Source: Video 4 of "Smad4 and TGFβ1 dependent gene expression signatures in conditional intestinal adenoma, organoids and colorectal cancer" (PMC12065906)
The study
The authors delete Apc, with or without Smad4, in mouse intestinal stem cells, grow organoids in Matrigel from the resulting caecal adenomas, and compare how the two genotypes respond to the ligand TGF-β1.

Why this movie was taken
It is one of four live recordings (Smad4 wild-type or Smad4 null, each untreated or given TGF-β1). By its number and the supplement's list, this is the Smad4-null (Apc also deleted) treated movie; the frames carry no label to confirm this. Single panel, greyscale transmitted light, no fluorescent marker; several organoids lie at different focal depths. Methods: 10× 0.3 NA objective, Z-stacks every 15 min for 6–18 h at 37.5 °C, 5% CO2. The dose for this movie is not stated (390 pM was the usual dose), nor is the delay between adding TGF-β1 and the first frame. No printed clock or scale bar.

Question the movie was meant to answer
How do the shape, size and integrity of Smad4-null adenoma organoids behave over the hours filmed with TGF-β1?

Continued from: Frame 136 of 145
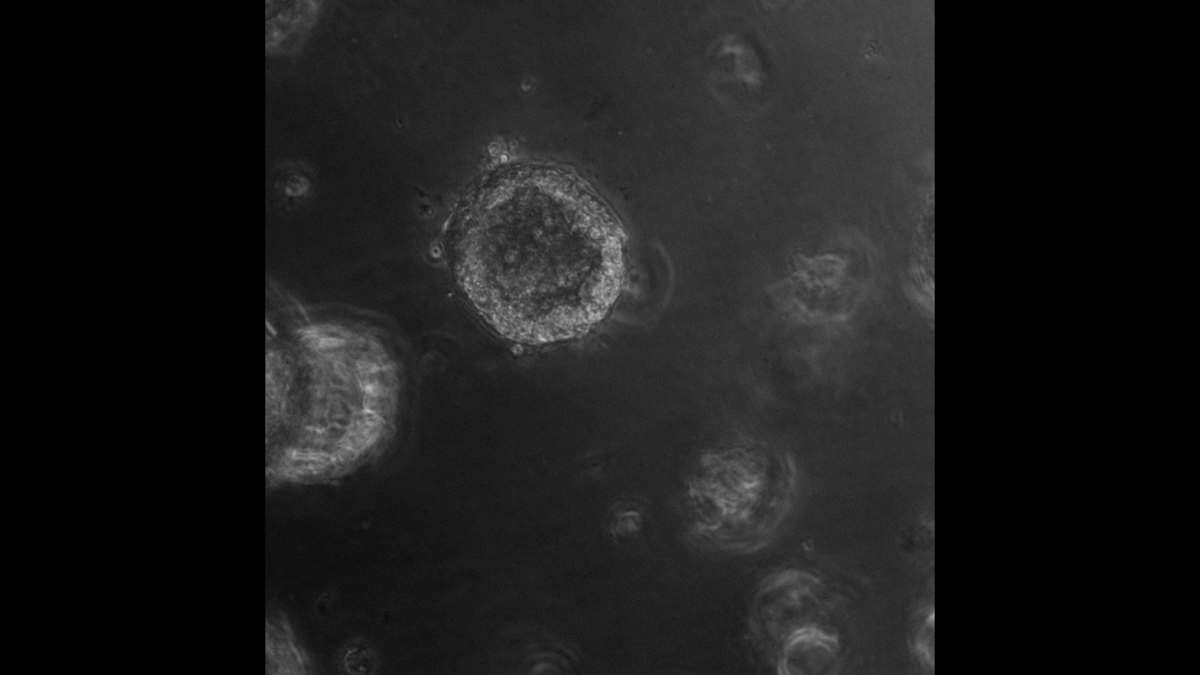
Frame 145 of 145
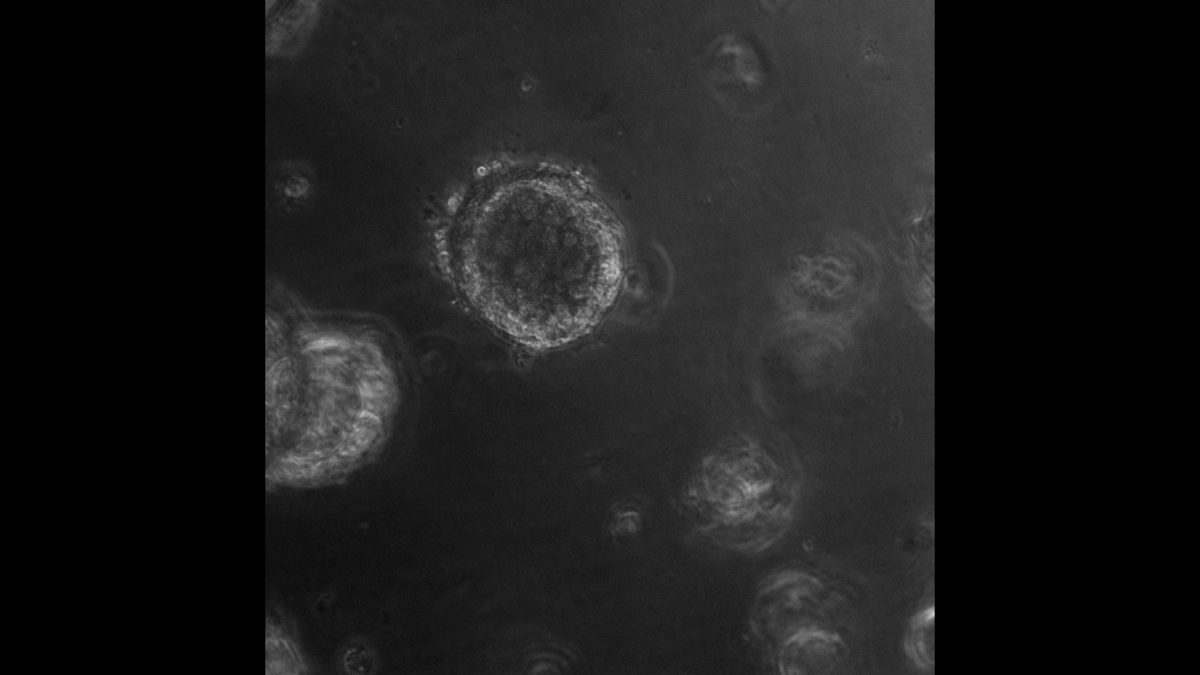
The large cyst has almost stopped shrinking. Over about an hour its width falls by about 5% while its height gains a percent or two, so the outer volume changes little. The lumen keeps its diameter, and its lower-right edge looks less jagged. Fluid entry may now match leakage, which would hold the inner surface out, although relaxing cells or a changed focal plane could do the same; resealing is not shown.

Shedding continues despite this. Rounded bodies appear one after another along the upper-left and left flanks, ending as a row against the epithelium, and fine fragments line the upper-right rim. Basally extruded, dying cells are still the likeliest source. The film off the right flank and the body beneath it stay in place.

The lower-left neighbour holds its reduced size. Faint outlines spread around some right-hand organoids, through swelling or defocus.

By the end, the cyst has lost most of its original volume but not its epithelial cohesion. Untreated Smad4-null cysts finish much the same way, whereas the treated wild-type cyst in its companion recording breaks into a spreading mass of loose cells. That contrast fits a crippled Smad4 arm protecting the cells, but it rests on very few cysts.

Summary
Each organoid is a closed cyst of adenoma epithelium. Apc loss keeps such cells Wnt-driven and stem-like, while ion and water transport into a sealed lumen normally keeps the cyst inflated. The 145 frames hold 73 different images; at 15 minutes each they span 18 h, the stated maximum, or about 7.5 minutes per frame.

The large cyst filled slightly and rounded up to about frame 37 (4.5 h), then roughly held its volume to frame 73 (9 h) with scattered single-cell changes. It shrank slowly, by about 14%, by frame 91 and nearly stabilised by frame 98. It then lost about 60% of its volume in one 15-minute step (frames 98–100, about 12.5 h), too fast for reduced secretion alone, so the epithelium probably opened. Slower shrinkage followed to frame 136 (17 h), as the wall thickened and rounded bodies appeared outside it. From frames 136 to 145 its size levelled off, but it did not refill. Its outer volume ended roughly 80–85% below the start. The lower-left neighbour drew in abruptly between frames 130 and 133.

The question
Largely answered for one cyst. With TGF-β1 (taking this as the treated Smad4-null movie, as its number says), the large organoid stayed round, unbudded and inflated for about 12 h, collapsed abruptly, and became a small, thick-walled, cohesive ball. Most other organoids were too blurred to measure.

The companion recordings show that collapse does not need TGF-β1. Without it, two Smad4-null cysts swelled by about 20%, then deflated suddenly (frames 40–43 and 80–82) and stayed small and cohesive; an untreated wild-type cyst partly deflated, refilled and then collapsed. The treated wild-type cyst differed: it shrank stepwise to less than a fifth of its volume by frame 34 and from about frame 52 broke into a spreading mass of loose cells. Smad4 loss therefore seems to preserve the epithelium's cohesion under TGF-β1 rather than its inflation. In other work, TGF-β1 killed wild-type but not Smad4-null intestinal organoids, although many of its target genes still responded (PMC10427365). One or two clear cysts per condition and an unknown dosing time keep this provisional.

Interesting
1. Slow shrinkage preceded the sudden collapse (frames 73–100), and no refilling followed, although the untreated wild-type cyst did refill after its first deflation. A small leak may have weakened the wall, with poor resealing or secretion afterwards. The sequence is clear; the cause is a guess. Luminal dextran with labelled ZO-1 would locate leaks, and forskolin would test secretion.

2. Rounded bodies gathered on the outer surface from about three hours after collapse, chiefly on the upper and left flanks (frames 122–145). Untreated Smad4-null cysts gathered similar bodies some hours after collapsing, so TGF-β1 is not required; crowding after the sheet lost tension could drive basal extrusion, or the cells could be dying. I am moderately confident they are cells. Cleaved caspase-3 imaging, and puncturing untreated cysts, would test this.

3. A faint curved film stands off the right flank, inside the cyst's former boundary. It is absent at frame 98, first shows at frame 100 with the collapse, and rounds into a dome with a body at its base by frame 130. That timing suits a detached basement membrane or a blister near the leak; an unfocused neighbour uncovered by the retreat remains possible. My confidence is low. Laminin and membrane labels in confocal stacks would tell.

